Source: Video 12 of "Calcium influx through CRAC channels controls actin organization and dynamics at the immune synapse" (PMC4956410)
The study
The authors let human Jurkat T cells spread on coverslips coated with anti-CD3 antibody, which form a flat contact resembling an immune synapse. They change calcium entry and image actin and associated proteins in the contact by live microscopy.

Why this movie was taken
It follows Abi1, part of a complex with the actin nucleation promotion factor WAVE2, in one live cell while the bath calcium is changed. The cell expresses EGFP-Abi1 and F-tractin-P-tdTomato, a marker of filamentous actin. Two views of the same cell are side by side: a pseudocolour intensity image on the left, apparently EGFP-Abi1, and a greyscale image on the right, apparently F-actin (the caption does not assign the panels). TIRF shows only the region within about 200 nm of the coverslip. The cell is first in 0.5 mM extracellular calcium, then perfused with 0 calcium, then 2 mM; printed labels give the solution ("0.5 Ca" first, "2 Ca" last). Frames are 15 s apart, 28 frames, no printed clock. Scale bar 5 µm.

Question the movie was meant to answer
Does the distribution of Abi1 across the contact depend on extracellular calcium, and if so, how quickly and reversibly?

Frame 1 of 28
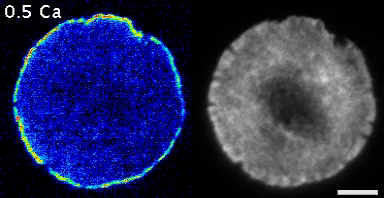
This Jurkat T cell has spread against anti-CD3 into a flat, nearly round contact about 20 µm across, its stand-in for an immune synapse. In such cells, receptor signalling activates Rac, which recruits and switches on the WAVE2 complex at the plasma membrane. WAVE2 then drives Arp2/3 to nucleate branched actin, which pushes the edge outward and flows back toward the centre. The same receptors deplete ER calcium stores, so STIM1 opens Orai1 channels and calcium enters from the bath. Changing bath calcium therefore tests whether this entry controls where the nucleation machinery sits.

In 0.5 mM calcium, the cell holds Abi1 in a very thin band at its outermost edge, with little in the interior, as expected if WAVE2 complexes are concentrated where new actin is made. The band is patchy and has gaps, some at notches in the margin, so recruitment probably varies locally between protruding and stalled or retracting stretches. F-actin extends much further inward, filling a broad zone around an actin-poor centre typical of a mature synapse, although membrane lifted out of the TIRF field could also dim the centre. Abi1 thus marks the probable assembly site, F-actin the wider network. One frame cannot show flow or protrusion.

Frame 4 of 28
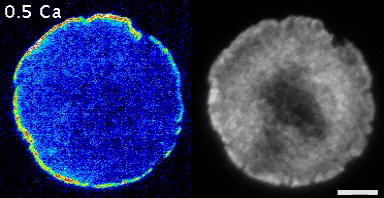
In steady 0.5 mM calcium, the cell keeps its WAVE2 machinery at the margin while redistributing it along the edge. Over 45 s the contact hardly changes in size, yet the Abi1 band remodels from one 15 s frame to the next. The gap at the lower-left notch fills by the next frame, new breaks open along the lower right, and a dense, slightly wider patch builds on the upper-left edge by the last frame. The rim is therefore a dynamic assembly, probably maintained by continual local recruitment and release of WAVE2 complexes. A nearly fixed outline suggests that actin assembly is roughly balanced by retrograde flow and local retraction, although flow cannot be tracked at this interval.

Abi1 also rises across the whole interior, in both halves and the centre as well as the rim, although the left half stays the stronger. F-actin does not rise with it, so the membrane has probably not simply moved closer to the glass; a larger membrane-proximal Abi1 pool or a brighter Abi1 exposure could both explain it. F-actin keeps its broad ring and depleted centre, so these fluctuations are the baseline for judging calcium removal.

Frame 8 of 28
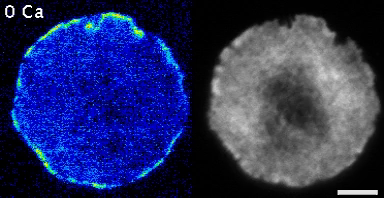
The cell begins to lose Abi1 from its margin in the first frame labelled 0 calcium. Through the last 0.5 mM frames the rim shifted patches but stayed nearly continuous, with dense stretches on the left. Now the densest stretches have faded and the band is thin and broken around much of the contact, with dense Abi1 on roughly half as much of the margin as 15 s earlier. This is broader than the earlier local flicker. Calcium entry therefore probably helps retain WAVE2 complexes at the edge, and their fast exchange would let the rim decline within about 15 s as cytosolic calcium falls. One frame cannot yet separate this from a transient dip.

Interior Abi1 does not clearly rise, so released complexes may enter cytosol beyond the TIRF field. It does not collapse either, which argues against general bleaching or detachment. The F-actin network has barely responded: its ring is only slightly brighter, the depleted centre is still small, and the margin is just beginning to look finely jagged. The whole contact shifts by a few tenths of a micrometre at the solution change, so the slightly displaced right flank is not a protrusion. The upper cleft began opening before the switch and cannot be attributed to calcium loss.

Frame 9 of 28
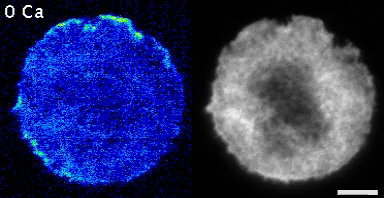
The cell now loses Abi1 from most of its margin, so the dip in the first 0-calcium frame was the start of a real response. The continuous arc on the lower-right edge disappears within 15 s and the right flank keeps almost no rim. Abi1 persists in short patches at the top, on the lower left and at a small point on the left edge. That point holds its place while the edge around it draws in, consistent with local WAVE2 activity sustaining protrusion there.

The contact shrinks by about 3% in area, drawing in by up to half a micrometre along the left and lower edges, as expected if less actin is nucleated at the rim. Yet the F-actin ring brightens by roughly a fifth, and the F-actin-poor centre broadens only slightly, so the cell is gaining filaments in the contact as it loses its WAVE2 rim. Filaments probably turn over more slowly in low calcium: in another cell of this study, photoactivated actin lasted longer and moved inward more slowly in 0 calcium. Interior Abi1 is also slightly higher, so some complexes may have moved off the edge but stayed near the membrane, although closer contact could raise both signals.

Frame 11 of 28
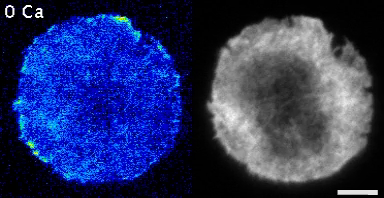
The cell is losing stable WAVE2 recruitment at its edge rather than switching it off outright. Over 30 s in 0 calcium, short Abi1 arcs re-form on the upper left and along the bottom, then mostly disappear within one frame, so signalling can still recruit the complex but probably cannot hold it. Patches at the top and lower left persist. Abi1 also becomes more evident through the interior, most clearly on the left, strengthening the case that some complexes now sit near the membrane away from the edge, though Abi1 alone does not show active WAVE2.

The F-actin network now reorganises strongly: its depleted centre nearly doubles in area, from about 50 to 95 µm², spreading mainly to the left and below and leaving faint filaments within it. The narrower ring that remains keeps its raised brightness, so the cell is not losing F-actin everywhere. Central filaments may disassemble or be drawn outward into the ring while turnover there stays slow, although central membrane lifting could contribute. The contact shrinks no further, but the margin stays jagged, with finger-like F-actin projections at the deepening upper-right cleft, suggesting less uniform protrusion.

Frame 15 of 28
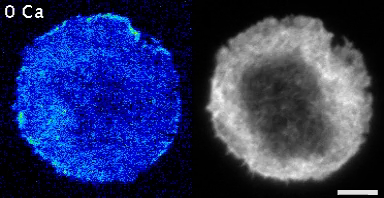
The cell settles into a low-calcium state in which WAVE2 complexes still reach the edge but do not rebuild a continuous rim. Over this minute Abi1 forms brief arcs at the upper left, bottom, lower right and beside the cleft, most of them changing within a frame or two. Even the persistent patch at the top spreads along the edge, then dims and thins, while Abi1 stays diffusely raised in the left interior. Receptor signalling probably continues to recruit the complex without holding it at the margin.

The contact keeps nearly the same area, so the early retraction did not continue: residual nucleation, other nucleators such as formins, or anti-CD3 adhesion could hold the edge. Fine F-actin spikes on the lower-left margin fit less uniform branched assembly; T cells lacking the Arp2/3 subunit ARPC1B also form spikes in place of lamellipodia (PMC12185546), though Abi1 cannot identify what builds these. The F-actin-poor centre grows only slightly more, becoming darker and a little more sharply bounded, while the ring around it brightens further, to about a third above its level in 0.5 mM calcium. F-actin is therefore concentrating in the ring, probably because filaments there turn over slowly; central membrane lifting remains possible.

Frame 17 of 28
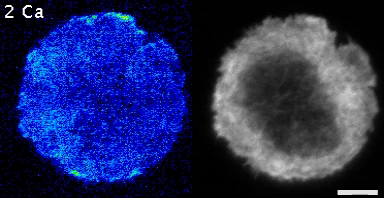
The cell has only just met 2 mM calcium and has not yet rebuilt its WAVE2 rim. In the last 0-calcium frame Abi1 still forms transient arcs along the lower-left edge and the upper-right flank. In the first 2 mM frame both are gone, leaving short, dense patches at the top and bottom. Recovery therefore takes longer than this first frame shows, perhaps because the bath must exchange and calcium must enter through Orai1 before recruitment stabilises.

The F-actin network appears to respond first. Its ring dims by about 15% within this last 15 s while interior Abi1 stays just as bright, so a general loss of focus or contact is unlikely. Returning calcium may already be speeding filament disassembly before Abi1 returns to the edge; one frame cannot exclude a passing dip. The F-actin-poor centre keeps its broad low-calcium extent, and the frayed lobe beside the cleft fills with F-actin. The whole contact also shifts sideways by about 0.3 µm at the solution change, which accounts for much of the apparent advance of the right flank and withdrawal on the left, so local protrusion is hard to judge here.

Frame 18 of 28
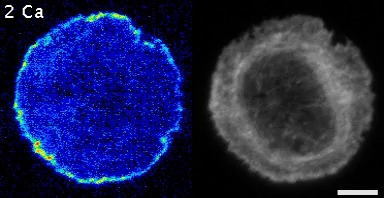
The cell restores a nearly continuous WAVE2 rim in one 15 s interval, so the loss was reversible and the recruitment machinery had stayed competent. Abi1 goes from isolated patches at the top and bottom to a thin margin, densest along the previously bare lower-left edge, although most stretches remain fainter than in 0.5 mM calcium at the start. It also falls by about a quarter through the interior, which supports the idea that complexes move between the interior membrane and the edge. Restored Orai1 entry probably stabilises WAVE2 at the margin.

Protrusion has not yet caught up. The contact slips back by about 0.3 µm as a whole, which explains most of the right flank's withdrawal and part of the left edge's advance, and the average gain in radius is under 0.1 µm.

F-actin dims further across the peripheral ring, to about 40% below its level in 0 calcium, and a brighter inner band now borders the depleted centre. Calcium is probably speeding disassembly while filaments gather into arcs; in other T cells such arcs are formin-built and contracted by myosin II (PMC12185546). A second cell in this study dims and forms arcs in the same way, and filaments here look sharper, so defocus is unlikely.

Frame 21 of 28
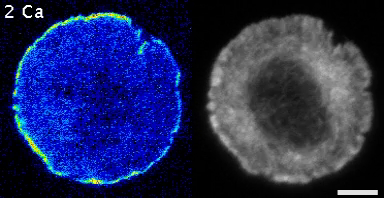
The cell holds its rebuilt WAVE2 rim for another 45 s in 2 mM calcium, so the recovery is sustained rather than a brief overshoot. Abi1 still shifts locally, thinning along the bottom and then returning, but the upper-left and top now carry a smooth, almost unbroken arc. The lower-right notch, where Abi1 had gathered, fills within 15 s, consistent with WAVE2-driven protrusion. The upper-right cleft persists despite Abi1 along its walls. Around the contact the edge advances by about 0.2 µm on average and its fine jaggedness smooths out, so spreading follows the rim's return with a delay.

The F-actin network recovers more gradually. Its depleted centre narrows by roughly 1.2 µm, the sharp inner band blends into a broader ring, and bright F-actin patches appear at the left and lower edges. Restored assembly at the rim, carried inward by retrograde flow, probably refills the network, although flow is not resolved here. Peripheral F-actin climbs back toward its 0.5 mM level but not to its 0-calcium level, so the extra filaments gained without calcium have been lost.

Interior Abi1 fluctuates but stays close to its level before calcium removal, consistent with exchange between interior and edge.

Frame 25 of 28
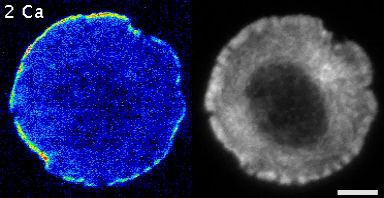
The cell keeps its WAVE2 machinery at the margin for another minute in 2 mM calcium, now with edge advance as well as recruitment. Abi1 thins along the lower left after the first frame, then returns as a dense arc by the end. The upper-left and top arc holds throughout, while the upper right flank remains patchy. The contact returns to its starting area: the right edge moves out locally by about half a micrometre, the left edge by less than 0.2 µm, and small notches open between advancing stretches, consistent with locally uneven Arp2/3 nucleation.

At the upper-right cleft, Abi1 condenses into a dense spot, then shrinks and leaves the inner wall, so recruitment there turns over within about 30 s. F-actin stays bright in the ring just inside the cleft and gains bright patches along the left and bottom margins.

The F-actin-poor centre stops narrowing, at about twice its starting area, and becomes slightly darker while keeping a sharp boundary. The rim, the edge and peripheral F-actin have thus recovered further than the centre has.

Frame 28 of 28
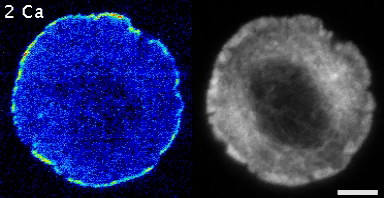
The cell ends the movie with its WAVE2 rim still in place, about 165 s after the first 2 mM frame. It keeps this rim by continually redistributing Abi1: the gap along the bottom fills within 15 s and the patchy right flank becomes nearly continuous, while the smooth upper-left arc thins and fragments. The lower-left arc almost vanishes, then partly re-forms.

The left edge dips by about 0.2 µm and then recovers, while a notch on the lower left draws in by roughly 0.4 µm close to where the Abi1 arc had faded. On the right flank a notch closes and reopens despite Abi1 along it, so protrusion and retraction again alternate under a maintained rim. F-actin gathers in the inner ring beside the centre, and faint filaments appear within the depleted core, probably from continued inward transport and central remodelling, but the centre does not shrink.

In this cell, calcium availability controls how stably Abi1 occupies the edge, with loss and recovery each within about 15–30 s of the label change. The restored rim is continuous but holds only about three-quarters of its starting Abi1 brightness, although interior Abi1 is near its starting level. This does not show whether calcium acts on WAVE2 directly or through actin.

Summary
The T cell keeps its contact spread by balancing actin assembly at the edge against inward flow and retraction. WAVE2 complexes, reported by Abi1, probably drive Arp2/3 assembly at the rim. In 0.5 mM calcium (0–90 s), Abi1 forms a thin, patchy rim that shifts continually while the outline stays nearly fixed. At the 0-calcium label (105 s) the rim thins, and by 120 s most of it is gone as the edge draws in slightly. Until about 225 s Abi1 returns only as short-lived arcs and a few persistent patches, while interior Abi1 rises by about a quarter. The F-actin-poor centre widens from about 40 to 105 µm², the surrounding ring narrows but brightens by about a third, and the margin turns jagged, yet the contact barely shrinks further. In 2 mM calcium (label at 240 s) the F-actin ring dims first, the rim is nearly continuous by 255 s, and it persists, with local turnover, to 405 s at about three-quarters of its starting brightness. The edge then advances back to its starting area over about two minutes. The actin network recovers more slowly, and its centre narrows only to about 80 µm².

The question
In this cell, yes: Abi1's distribution depends on extracellular calcium, rapidly and reversibly. The rim of frames 1–7 weakens in frame 8, is mostly lost by frame 9 and stays fragmentary through frame 16. It is still absent in frame 17, the first at 2 mM, and nearly continuous in frame 18. Loss and recovery therefore each take about 15–30 s from the label change, although bath exchange limits that timing. Position recovers more fully than amount: dense Abi1 covers about 40–55% of the margin afterwards, against 63–72% before. The movie answers the question clearly for distribution, but only partly for generality and mechanism. It shows one cell, no cytosolic calcium readout and no solution-exchange control, and recovery used 2 mM rather than 0.5 mM. The whole contact also shifts by about 0.3 µm at each solution change, so small edge movements in frames 8–9 and 17–18 should not be read as protrusion or retraction.

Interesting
1. F-actin in the ring brightens in 0 calcium (frames 9–16) and dims when calcium returns, beginning in frame 17, before the Abi1 rim reappears in frame 18. Calcium may promote filament turnover independently of its effect on WAVE2. Confidence is fairly high for the brightness change, which a second cell of this study without Abi1 also shows (Video 6), and moderate for the order, which rests on one frame. Test with faster imaging of calcium, Abi1 and photoactivated actin together.

2. The F-actin-poor centre ends at twice its starting area (frames 1, 28), although the rim recovers. The network may retain a memory of calcium loss, or synapses may simply mature this way. The second cell's centre also stays large after calcium returns. The size difference is clear; its cause is not. Test with time-matched cells in constant calcium and repeated switches.

3. The margin is scalloped by short notches in calcium but finely jagged without it (frames 1, 15, 28). Losing WAVE2 could shift the balance from branched protrusion toward formin-built spikes. Confidence is moderate for the shape change, which reverses within about 45 s of the calcium label, and low for its cause. Test with faster imaging of Arp2/3 and formins, plus CK-666 or SMIFH2.

